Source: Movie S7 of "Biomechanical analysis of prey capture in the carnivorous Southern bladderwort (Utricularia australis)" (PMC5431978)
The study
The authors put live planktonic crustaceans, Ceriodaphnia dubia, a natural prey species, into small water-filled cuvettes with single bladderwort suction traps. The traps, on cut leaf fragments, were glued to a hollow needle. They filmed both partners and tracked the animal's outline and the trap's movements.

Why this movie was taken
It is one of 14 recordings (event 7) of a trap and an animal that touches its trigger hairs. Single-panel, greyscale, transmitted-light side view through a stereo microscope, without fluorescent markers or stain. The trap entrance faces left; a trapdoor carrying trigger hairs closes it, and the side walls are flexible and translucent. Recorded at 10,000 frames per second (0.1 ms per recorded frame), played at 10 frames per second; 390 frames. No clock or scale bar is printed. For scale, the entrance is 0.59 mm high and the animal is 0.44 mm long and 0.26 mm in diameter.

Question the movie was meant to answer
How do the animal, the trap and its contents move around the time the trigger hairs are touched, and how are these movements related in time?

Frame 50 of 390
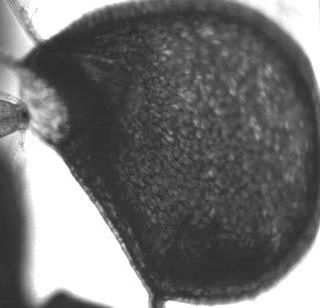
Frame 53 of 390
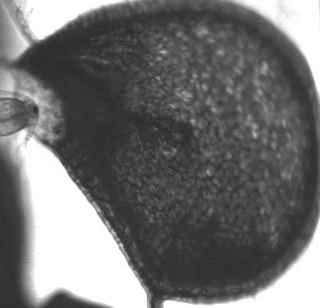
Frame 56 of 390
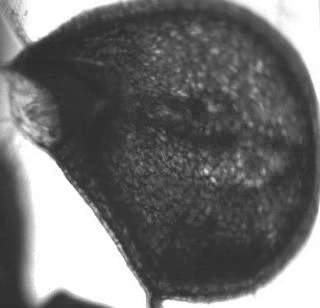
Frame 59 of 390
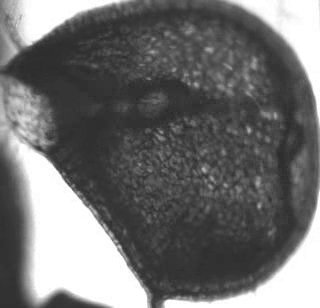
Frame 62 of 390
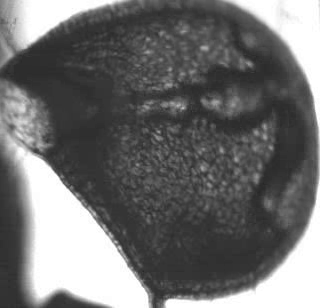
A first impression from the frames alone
Wall recoil starts behind the entrance and crosses the bladder as a travelling front. In the frames, a dark tongue appears behind the entrance by frame 53. By frame 56 it has become a curved front close to the back wall, ahead of the prey, while the wall cells keep their pattern and move only with the trap. The notes estimate 2-3 m/s. If the suction came from even bowing of both walls, the whole side would be expected to change together. Inference: the wall snaps from inward-curved to outward-curved by a localised transition front, like an elastic shell, so the release of stored energy is ordered in space. Inflow could then be shaped by where the wall opens first.

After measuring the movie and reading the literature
Dark front is a water jet, not wall
The dark tongue that shoots across this bladderwort trap is water squirting into a trap that was mostly full of air, as the authors themselves report, and not a ripple of snapping in the trap wall.

What could not be tested comes first: a side view gives no wall depth, so the order of wall bowing cannot be measured here. Everything else speaks against the wall reading.

The first reader saw something real. In Movie S7 a dark tongue appears behind the entrance and crosses the bladder in about half a millisecond, well ahead of the prey. Its tip is at x = 154, 193, 220 and 258 px in frames 52 to 55 and it merges with the rear rim by 56-57, roughly 2 m/s. It does not carry the wall cells with it.

The reader proposed that the side wall snaps outward in a travelling front. If so, wall at the back should stay still until the front comes. Yet 10 of 10 wall patches are moving by frames 49-50, before a front can be seen; the rear midline patch moves from 49, while the dark front gets there at 55-56. Part of this is the whole trap moving forward. As the front passes, texture correlation falls locally, but in 3 of 4 midline patches displacement continues smoothly; the fourth is lost. Something is passing behind the wall and changing how light comes through it.

The following frames say what. The tongue reaches the back wall and a dark-edged, lighter area spreads along the rear. The prey then rides down the band as a dark-outlined bulge. A dark-edged column lasts for about 2 ms, breaks, and the boundary rounds off to a large smooth dark-rimmed body that remains to the end. This is how an air-water surface behaves, and small free bubbles with the same rim appear in S4 and S10.

The other movies agree. S5 shows a sharper tongue which bends, folds and breaks up; its 8 of 8 wall patches start before the tongue is clear. In 4 of 4 mainly water-filled recordings, from three traps, no such tongue runs ahead of the prey, although their walls must recoil too. In S4 an existing bubble is stretched ahead of the prey. Wall timing in S8 was too noisy to use.

The source paper reports exactly this: the CE 07 trap, Movie S7, was to a great extent filled with air, a water jet travels straight from the entrance to the rear wall and splashes there, CE 05 shows the same, and the others were mainly water-filled. The first reader had named an inflow jet as what would refute the idea.

What is left as new is a tip speed and the patch timing. A one-frame lead of the upper wall in S7 is not seen in S10 and is explained as well by trap movement. Score low.

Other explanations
Localised wall snap travelling front to back (first reader): about 2%. For: starts behind the entrance, moves ahead of the prey. Against: wall at the rear moves before it arrives; no jump in in-plane displacement in the 3 of 4 midline patches that stay trackable; the same tongue folds and breaks in S5; absent in 4 of 4 water-filled recordings, whose walls must also recoil. Not tested: wall depth. 

The prey or its shadow: under 1%. Body is still outside when the tongue is mid-trap. 

Debris or other contents moved by inflow: under 1%. No matching object before firing; does not explain the later rounded boundary. 

Compression, splice or display artefact: under 1%. Progressive over consecutive frames and repeated in S5. Periodic 12-frame jumps in frame difference occur in S6, but not with this shape.

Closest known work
PMC5431978 (source, opened): nearest; same event, same movie, described as a water jet through air hitting the rear wall. Left as new: only a tip speed and the wall-patch timing, neither of which changes the conclusion. 
PMC4717191 (opened, passages): review; traps firing in air aspirate bubbles which can short-circuit resetting, and lateral walls go from concave to convex on firing. No travelling wall front in the passages read. 
PMC3103537 (opened, passages): buckling is assigned to the door, wall recoil treated through trap width; notes that accidental triggering on transfer usually leads to an air bubble being taken in. 
PMC5608911 (opened, passages): walls relax on firing; cites a top fluid speed of 1.5 m/s for U. inflata, same order as the jet here.

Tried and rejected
Looked for a wall front independent of the jet by tracking wall patches. S7: 10 of 10 patches pass 0.3 px at 49-50. S5: 8 of 8 at 68-69. S4: 7 of 7 at 68-69. S10: 6 of 6 pass 1 px at frame 84; the 0.3 px threshold is unusable there because pre-firing noise reaches 0.41 px. S6: small movement, no clear front-to-back order. S8: no result, because pre-firing displacement reaches 1.27 px. In S5 the 1 px threshold is crossed at 69-71, latest in the two patches nearest the entrance, the reverse of the proposed order. The darkening measure also responds to moving prey, bubbles and trap outline in S4, S8 and S10, and to the trap edge in S5, so absence in the water-filled recordings rests on looking frame by frame or at one-to-three-frame steps around firing, and I give no S5 speed.

